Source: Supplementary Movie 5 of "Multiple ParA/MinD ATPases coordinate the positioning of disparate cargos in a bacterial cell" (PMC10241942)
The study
The authors work with Halothiobacillus neapolitanus, a slow-growing, sulfur-oxidizing bacterium that encodes several ParA/MinD-family ATPases. They delete these ATPases one at a time and image fluorescently labelled cargos in living cells.

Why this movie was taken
It follows carboxysomes (carbon-fixing protein compartments) in strains lacking an ATPase other than the carboxysome's own, McdA. Three stacked panels: A, ΔparA; B, ΔminD; C, ΔflhG. In other bacteria these genes are known for roles in chromosome segregation, division-site placement and flagella, respectively. Green is CbbS-mTurquoise2, a tagged Rubisco small subunit that marks carboxysomes. Blue is phase contrast, in which cells appear dark. DNA is not labelled. Cells grow on agarose pads at 30 °C in 5% CO2; the methods give one frame per 2.5–5 min. Each panel has its own clock (hr:min), starting at 00:00 and reading 18:05 (A), 04:30 (B) and 03:45 (C) in the last frame. The authors added arrows and pauses. Scale bar probably 1 µm, as in the matching figure.

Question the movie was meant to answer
How are carboxysomes arranged and passed to daughter cells as these mutants grow and divide?

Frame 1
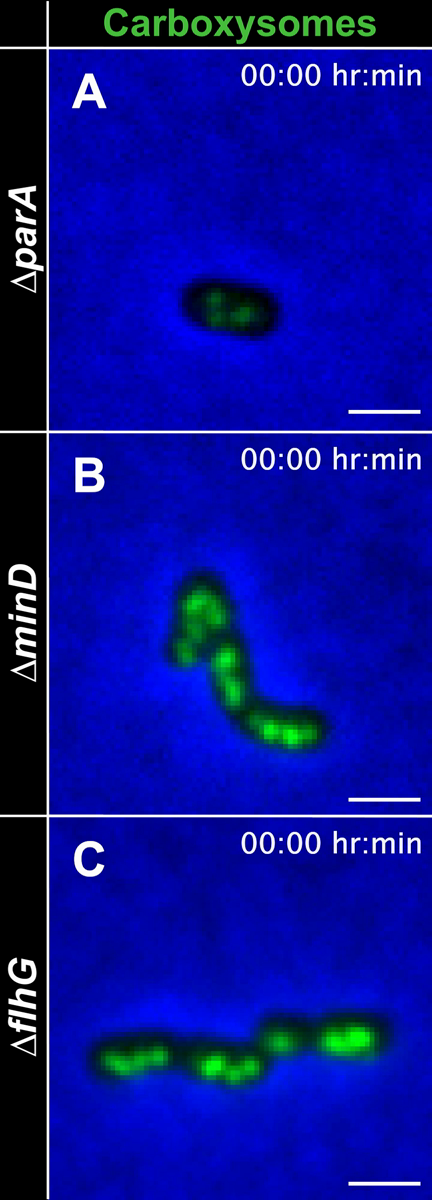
Halothiobacillus neapolitanus fixes CO2 inside carboxysomes, protein shells roughly 100 nm across that pack Rubisco with carbonic anhydrase so that CO2 builds up around the enzyme. From other work, the ATPase McdA binds the nucleoid and its partner McdB sits on the carboxysome. McdB releases McdA locally, and each carboxysome follows the resulting McdA gradient, so carboxysomes spread along the nucleoid and both daughters inherit some. Without McdA they clump. Here McdA is intact and a relative is missing, which asks whether ParA, MinD or FlhG also positions carboxysomes, directly or by disturbing the chromosome or the division site that McdA depends on.

At the start, all three mutants still hold their carboxysomes apart. CbbS marks several foci spread through the single ΔparA cell and along the cell bodies of the ΔminD and ΔflhG chains, rather than one polar clump. Each focus may contain several carboxysomes, since they are smaller than the resolution limit. The ΔparA cell's weaker signal could mean less Rubisco or just different display scaling. The ΔminD and ΔflhG cells are already joined or touching in chains, and the ΔflhG chain includes one short unit with a single fainter focus, perhaps from off-centre division, though no division has been seen yet.

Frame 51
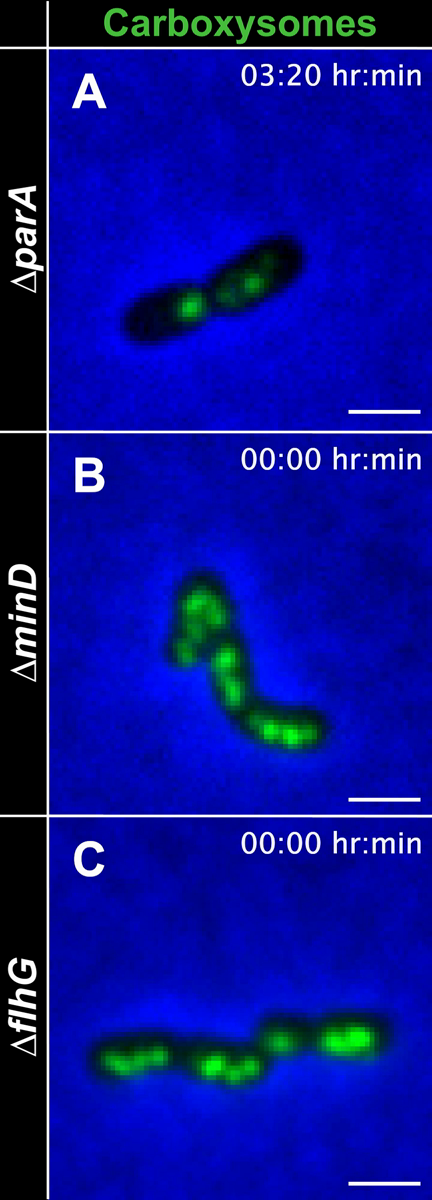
The ΔparA cell has grown to roughly twice its length and constricted near its middle, and its two daughters now hold their carboxysomes very differently. As the cell elongated, CbbS foci kept rearranging but stayed spread out. Both halves held several foci when constriction appeared around 02:10, and still did at 02:45 with the waist deeply pinched. By 03:20 one daughter's foci had merged into a single bright spot beside the division site, leaving the rest of that cell nearly empty, while its sister kept separate foci.

Both daughters thus inherited carboxysomes, but one rapidly lost their spacing. ParA probably matters indirectly here: if chromosome segregation failed, that daughter may have little or no nucleoid for McdA to bind. The spot's place suggests carboxysomes followed DNA being drawn into the sister until the septum stopped them. With DNA unlabelled, local McdA failure remains possible.

The ΔminD and ΔflhG clocks are still at 00:00, so those panels add nothing yet.

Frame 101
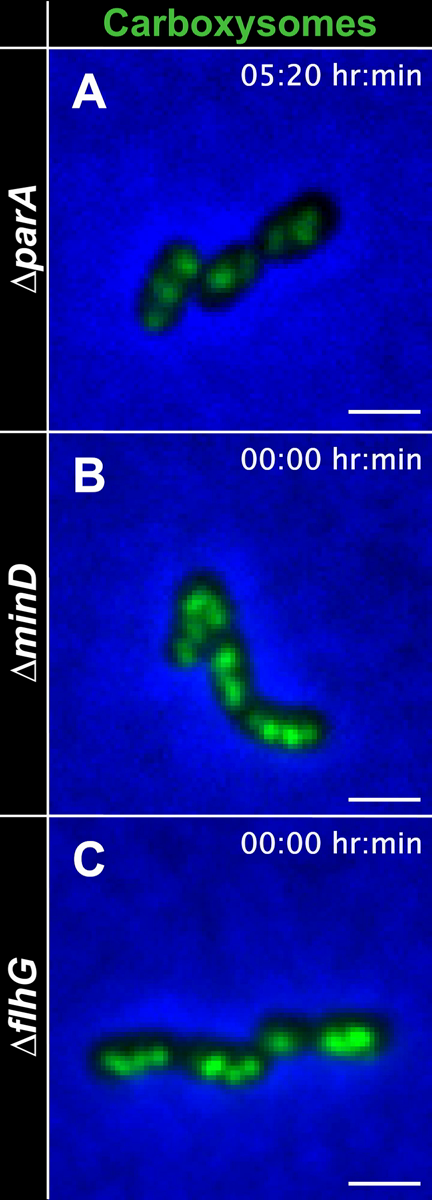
The collapsed ΔparA daughter lets its carboxysomes go, but this is probably release rather than rescue. Its single CbbS spot still sits against the division site at 03:25; some signal has left it by 03:30, and by 03:35 signal runs along the whole cell. Ten minutes is too fast for a new set of carboxysomes to be built, so the clump most likely came apart. The foci then rearrange from frame to frame, so the three seen at 05:20 are a passing arrangement, not restored spacing.

This daughter also nearly stops growing: its area rises only about 5% from 03:10 to 04:30, while its sister's rises about 30%. That argues against a chromosome coming back. More probably the sister drew the nucleoid through the narrowing septum, carboxysomes followed McdA on it until the septum blocked them, and septum closure then freed them in a cell without DNA. In a companion ΔparA movie with stained DNA, one daughter's nucleoid is drawn into its sister in this way, most of it within about 40 minutes. DNA is not labelled here, so this remains inference.

The sister constricts from about 04:25, and both its halves keep CbbS foci. ΔminD and ΔflhG remain paused.

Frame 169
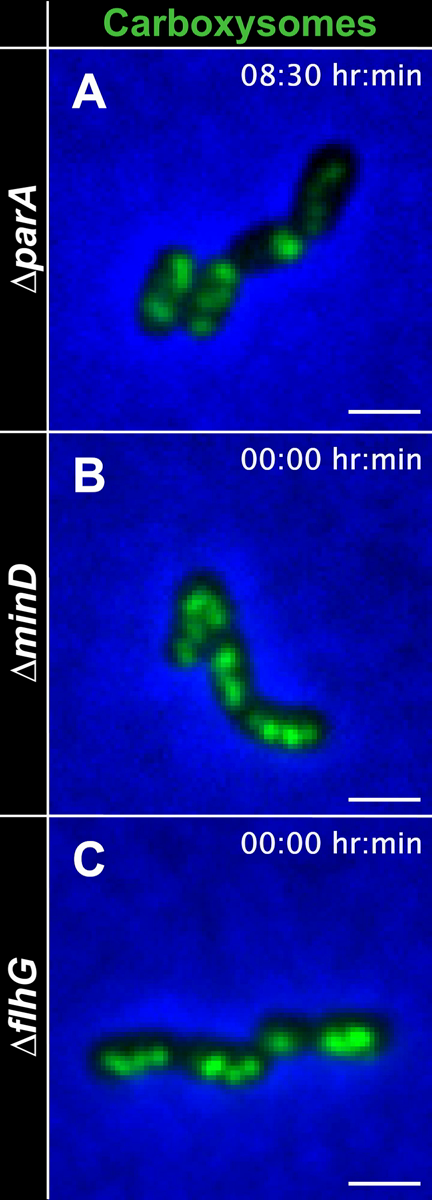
Carboxysome collapse in ΔparA now recurs at every division of the line. In the pair that constricted from about 04:25, the inner daughter's CbbS foci draw toward the septum from 05:35 and form one bright spot against it at 05:45–05:50, leaving the rest of that cell nearly empty; five minutes later, at 05:55, signal already runs along the whole cell. The outer sister keeps its foci, elongates and shows a waist from about 07:15. Both its halves hold separate foci then, but the inner one gathers its signal from 08:10, and by 08:25–08:30 it too holds a single spot beside the newest septum.

Three collapses, each 65–80 minutes after the waist appeared, in one daughter and at the new pole, make a chance drop in McdA activity less likely. They favour chromosomes that fail to separate: the sister probably draws the nucleoid through the closing septum, with McdA and its cargo following until the septum stops the carboxysomes. DNA is unlabelled, so this remains inference. The daughter that collapsed first has not divided, and its foci keep shifting between its ends and middle, as expected if no nucleoid holds them. ΔminD and ΔflhG remain paused.

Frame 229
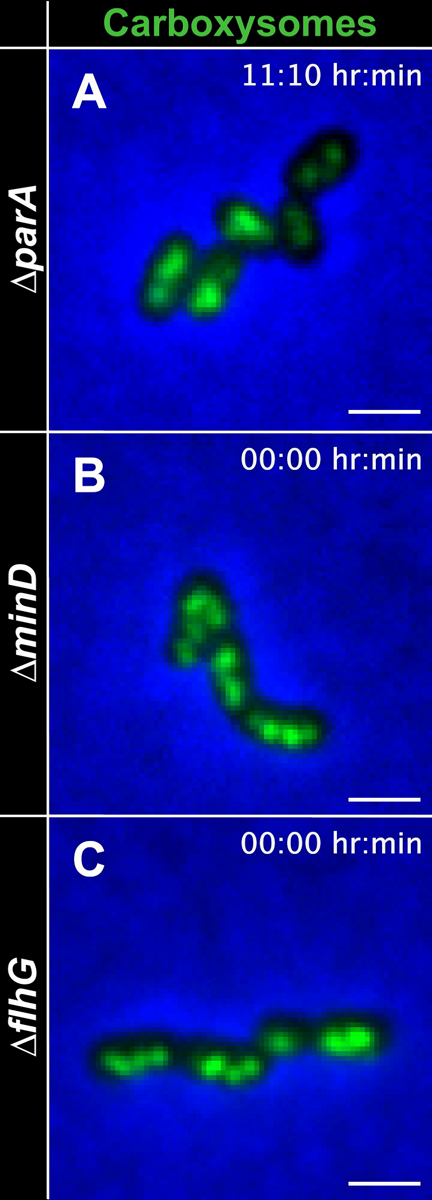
The third collapsed ΔparA daughter now frees its carboxysomes. Its single CbbS spot stays against the septum until 08:50, and at 08:55 the signal lies in the far half of the cell; by 09:10 a bright focus at the far end and a dimmer one near the old site mark a new arrangement, which keeps changing. The cell swings out of line with its sister between 08:40 and 09:15, as expected when a septum parts. Release at about the time of separation fits cargo held by DNA threaded through the septum and let go once that DNA was gone.

The outermost cell, whose foci stayed spread, shows a waist from about 10:05. Both halves inherit carboxysomes, and neither has a tight septal clump at 11:10. That is too early to count as an escape, because the earlier collapses came 65–80 minutes after the waist.

The two cells that collapsed earlier have not divided again and have kept their length, while their signal shifts between one end and along the cell. The outermost line keeps dividing and stays dimmer. Arrested growth after collapse fits a missing chromosome better than a late one, though DNA is not labelled. ΔminD and ΔflhG remain paused.

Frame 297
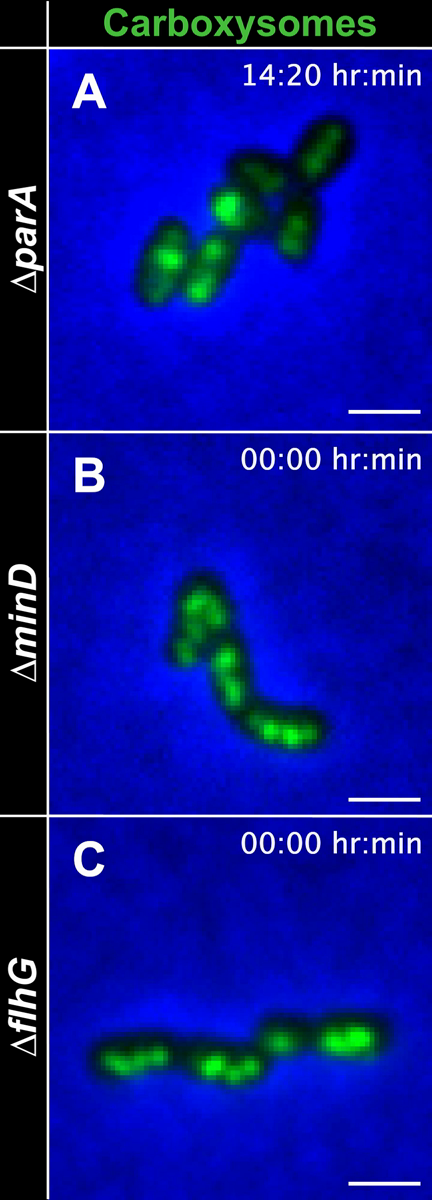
The ΔparA lineage repeats its fault a fourth time. The inner daughter of the division that began at 10:05 gathers its CbbS signal into one spot at the septum by 11:40–11:50; the spot is breaking up at 11:55, signal lies in the far half at 12:00, and by 12:05 it is spread along the cell. Its outermost sister grows and constricts again from about 13:20, a little over three hours later, with dim foci in both halves and no clump seen yet.

The three daughters that collapsed earlier have barely grown and have not visibly divided; the oldest has kept nearly the same length for about nine hours. Their foci keep wandering between one end, the middle and several spots, which suggests cells with no chromosome. The sister probably pulls the nucleoid through the closing septum, dragging carboxysomes to it, and once freed they diffuse. These cells are also the brightest. Lack of dilution alone does not explain that: total CbbS signal in the oldest roughly tripled within six hours of its collapse, then levelled off, while the outermost cell showed no such rise. It probably kept making Rubisco for a while from leftover messages. A DNA label is still needed.

ΔminD and ΔflhG remain paused.

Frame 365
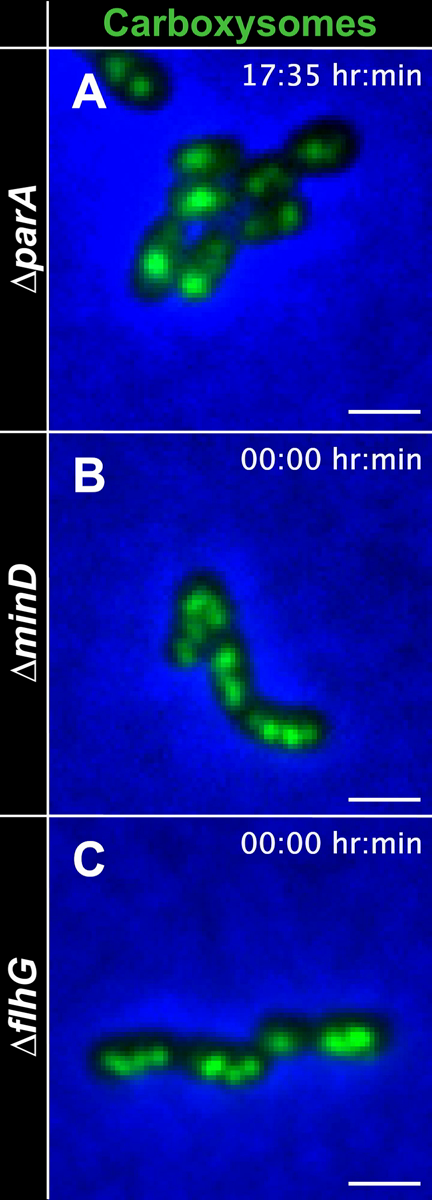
The ΔparA lineage makes the same error a fifth time, and the timing points to the closing septum as the trigger. The inner daughter of the division that began near 13:20 gathers its CbbS signal into one spot against its sister by 15:05, and at 15:10 most of that cell is empty. The spot has come apart by 15:15, signal fills the far half at 15:20, and later it is diffuse along the cell. All five collapses were complete roughly 65–105 minutes after a waist was first seen, and each spot then dispersed within 5–10 minutes. Slow gathering followed by sudden release fits carboxysomes following McdA on a nucleoid leaving through a narrowing septum, then drifting freely once the DNA has gone.

The outermost cell shows a new waist by 16:50, nearly three and a half hours after the last, with foci in both halves. No clump is seen in its new inner daughter by 17:35. The older collapsed cells show no clear division, and their foci keep wandering, as expected without chromosomes; DNA remains unlabelled. ΔminD and ΔflhG remain paused.

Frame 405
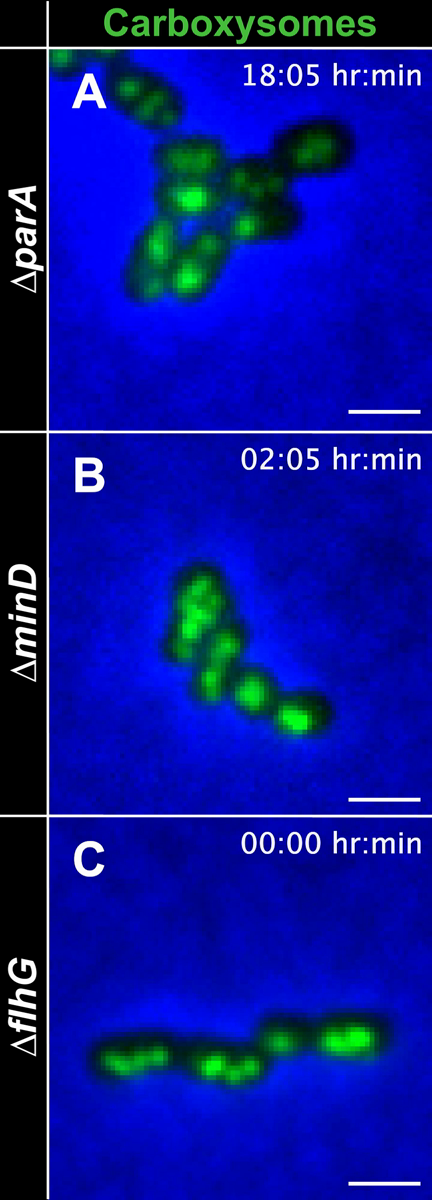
The ΔminD cells now grow and divide, and carboxysomes reach both products of a division that looks off-centre. The cell at the chain's free end first bends away from its neighbour between 00:30 and 00:45, probably as an older septum parts. Its CbbS signal splits and rejoins at first, but from 00:55 it stays in two areas, with a waist between them that is clear by 01:10 and lies nearer the neighbour. By 02:05 the inner daughter is short and round, with one focus, while the outer one is somewhat longer, with a bright spot nearer the septum. In other bacteria MinD keeps FtsZ, the division-ring protein, away from the poles, so misplaced division is expected here, and a companion ΔminD movie also shows asymmetric divisions. McdA probably spread the carboxysomes before this septum formed, and the small daughter kept whatever was on its side. Whether it got a chromosome is unknown.

In the neighbouring cell the foci rearrange from frame to frame, at times forming one body and at times several, so they are mobile rather than held in a clump.

ΔparA stops at 18:05, too soon to show whether its newest inner daughter collapses. ΔflhG remains paused.

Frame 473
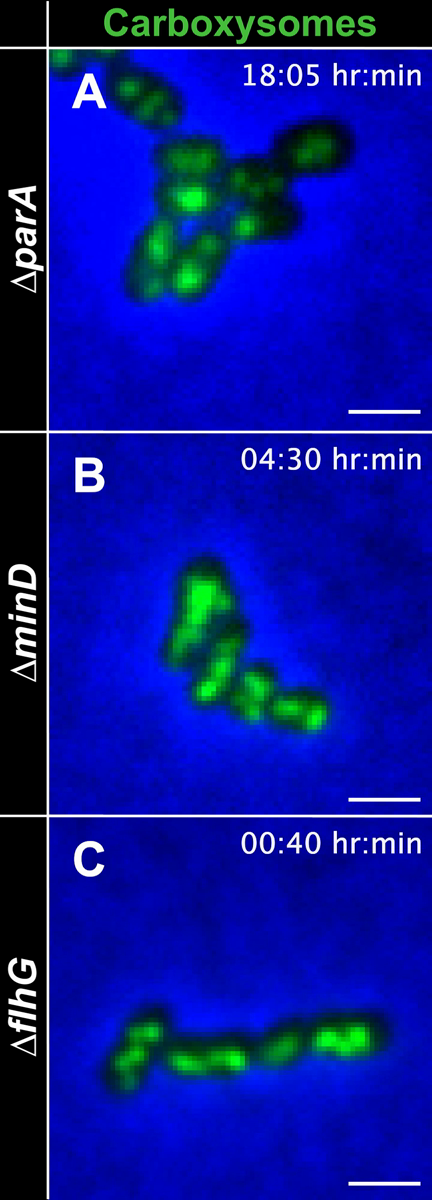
The outer ΔminD daughter now shows the collapse seen in ΔparA, so the fault is not unique to losing ParA. Its CbbS signal, already leaning toward the septum at 02:05, is drawn into one tight spot there by 02:15–02:30; the authors mark it with an arrow at 02:35. It stays for over half an hour, leaving the rest of the cell nearly empty through 03:05. At 03:10, a single frame later, signal has spread across the cell. It then shifts between the two halves from frame to frame, as expected of carboxysomes no longer held on a nucleoid. The spot formed about 75–95 minutes after the waist appeared, close to the ΔparA timing. Off-centre division probably left the chromosome across the septum, and carboxysomes followed McdA as the DNA was drawn into the sister, then drifted free once the septum closed. The short sister keeps elongated or multiple foci, so it more likely holds the chromosome. DNA remains unlabelled.

ΔflhG has started: from about 00:15 its end cell pivots at the junction with its neighbour, and by 00:40 it stands at an angle, probably as daughters loosen; foci remain spread along the chain.

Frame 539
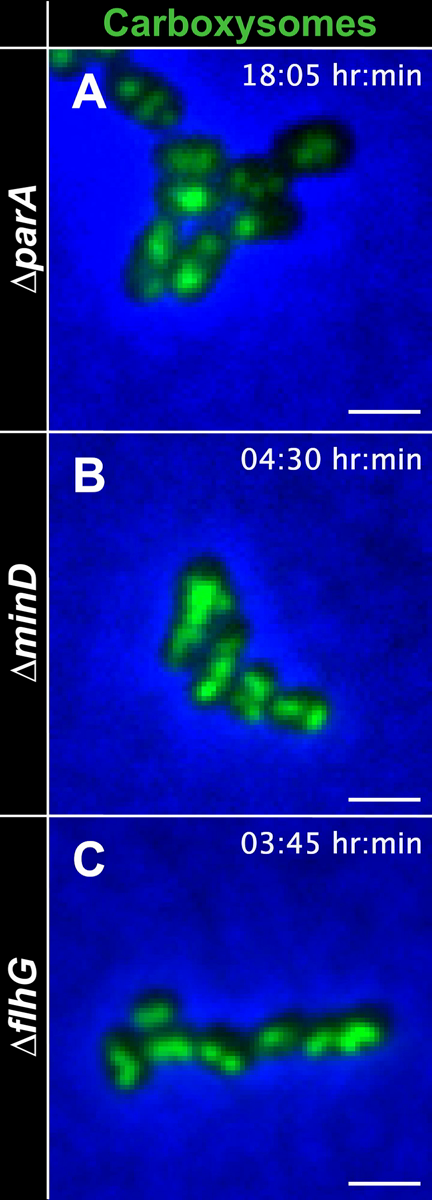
The ΔflhG strain shows the same collapse, so losing any of these three ATPases can leave a daughter unable to hold its carboxysomes apart. The chain's end cell divides: its CbbS signal stays parted from about 01:50, and two daughters are distinct by 02:10. From 02:15 the upper daughter's signal is one spot against its sister, arrowed at 02:20, with the rest of the cell nearly empty through 02:55. At 03:00 it has two foci, and soon afterwards signal runs along the cell, while the sister keeps foci along its length throughout.

The neighbouring cell also divides, its CbbS parting from about 01:40. Its round daughter keeps several foci, but the other, between that cell and the end pair, probably collapses too: its signal tightens into one compact spot in the half nearer its sister from 03:15 to 03:40, then spreads across the cell at 03:45.

In a companion ΔflhG movie, a cell with a single ParB-marked origin divides and leaves one daughter without a clear focus, so division with too few chromosomes is a likely cause. Misplaced division is another, since FlhG restrains polar division in Campylobacter [PMC3228812]. Either way, carboxysomes would follow McdA on a departing nucleoid. Without a DNA label, this remains inference.

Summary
Carboxysomes spread along *H. neapolitanus* cells because, from other work, McdA on the nucleoid interacts with McdB on each carboxysome. All three mutants begin with several separate CbbS foci. The outermost ΔparA line keeps dividing every two to three and a half hours (waists from about 02:15, 04:25, 07:15, 10:05, 13:20 and 16:50). After each of the first five divisions, 65–105 minutes after the waist appears, one daughter's carboxysomes are gathered into a single spot against the septum (03:20, 05:50, 08:30, 11:50, 15:05). The spot then disperses within 5–10 minutes, and the other daughter keeps separate foci. A ΔminD daughter is collapsed from about 02:15–02:30 to 03:05. A ΔflhG daughter is collapsed from 02:15 to 02:55, and a second, unmarked one probably from 03:15 to 03:40.

The likeliest mechanism is a nucleoid lost to the sister through a closing septum. Carboxysomes follow McdA on the departing DNA, stop at the septum, and are freed when it closes, in a cell left without a chromosome. A companion ΔparA movie with stained DNA shows one daughter's nucleoid drawn into its sister. These proteins therefore probably affect carboxysomes indirectly, through chromosome number, segregation or septum placement. DNA was not labelled here, so this is inference.

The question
The movie largely answers it. Carboxysomes are usually spread as several foci, and both daughters received some at every division I could follow, so none of the three ATPases is strictly required for spacing or inheritance. Inheritance does not even seem to need a chromosome: daughters that probably lose theirs still keep carboxysomes. Those daughters bundle them at the new pole first and then release them. ΔparA shows this best (03:20–03:35, 05:45–05:55, 08:25–08:55, 11:40–12:05, 15:05–15:20). ΔminD shows it at 02:15–03:10 and ΔflhG at 02:15–03:00, with a probable second case at 03:15–03:45. After release the foci shift from frame to frame, so they are free rather than respaced. Companion movies supply controls: wild-type daughters keep several foci through division, and ΔmcdA cells hold static polar clumps. The movie cannot establish frequency or cause: it follows few, probably selected cells, with no DNA label.

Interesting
Collapsed ΔparA daughters barely grow and show no clear division, the first for over 14 hours, yet brighten. Total CbbS signal in the first roughly tripled within six hours and then levelled off, so lack of dilution is not the whole reason; leftover messages may keep making Rubisco. Confident of the growth arrest, moderately of the rise; label DNA and measure size and CbbS in each daughter, with and without a translation inhibitor.

After collapse, foci wander instead of parking at a pole as in ΔmcdA. When McdB cannot bind McdA, carboxysome clusters are excluded from the nucleoid and pushed to the poles [PMC12204374], so polar parking may need a nucleoid to do the excluding. Confident of the dispersal, unsure of the cause; follow carboxysomes in anucleate cells with and without McdA.

From the second division on, the collapsing ΔparA daughter is the inner one, while the outermost cell, carrying the older pole, keeps growing. The chromosome may stay tethered at the old pole when ParA is absent; in the companion ΔparA movie ParB stays near one pole, on the side that keeps the DNA. This is tentative, coming from one lineage; image a ParB-labelled origin with tracked pole age in many lineages.

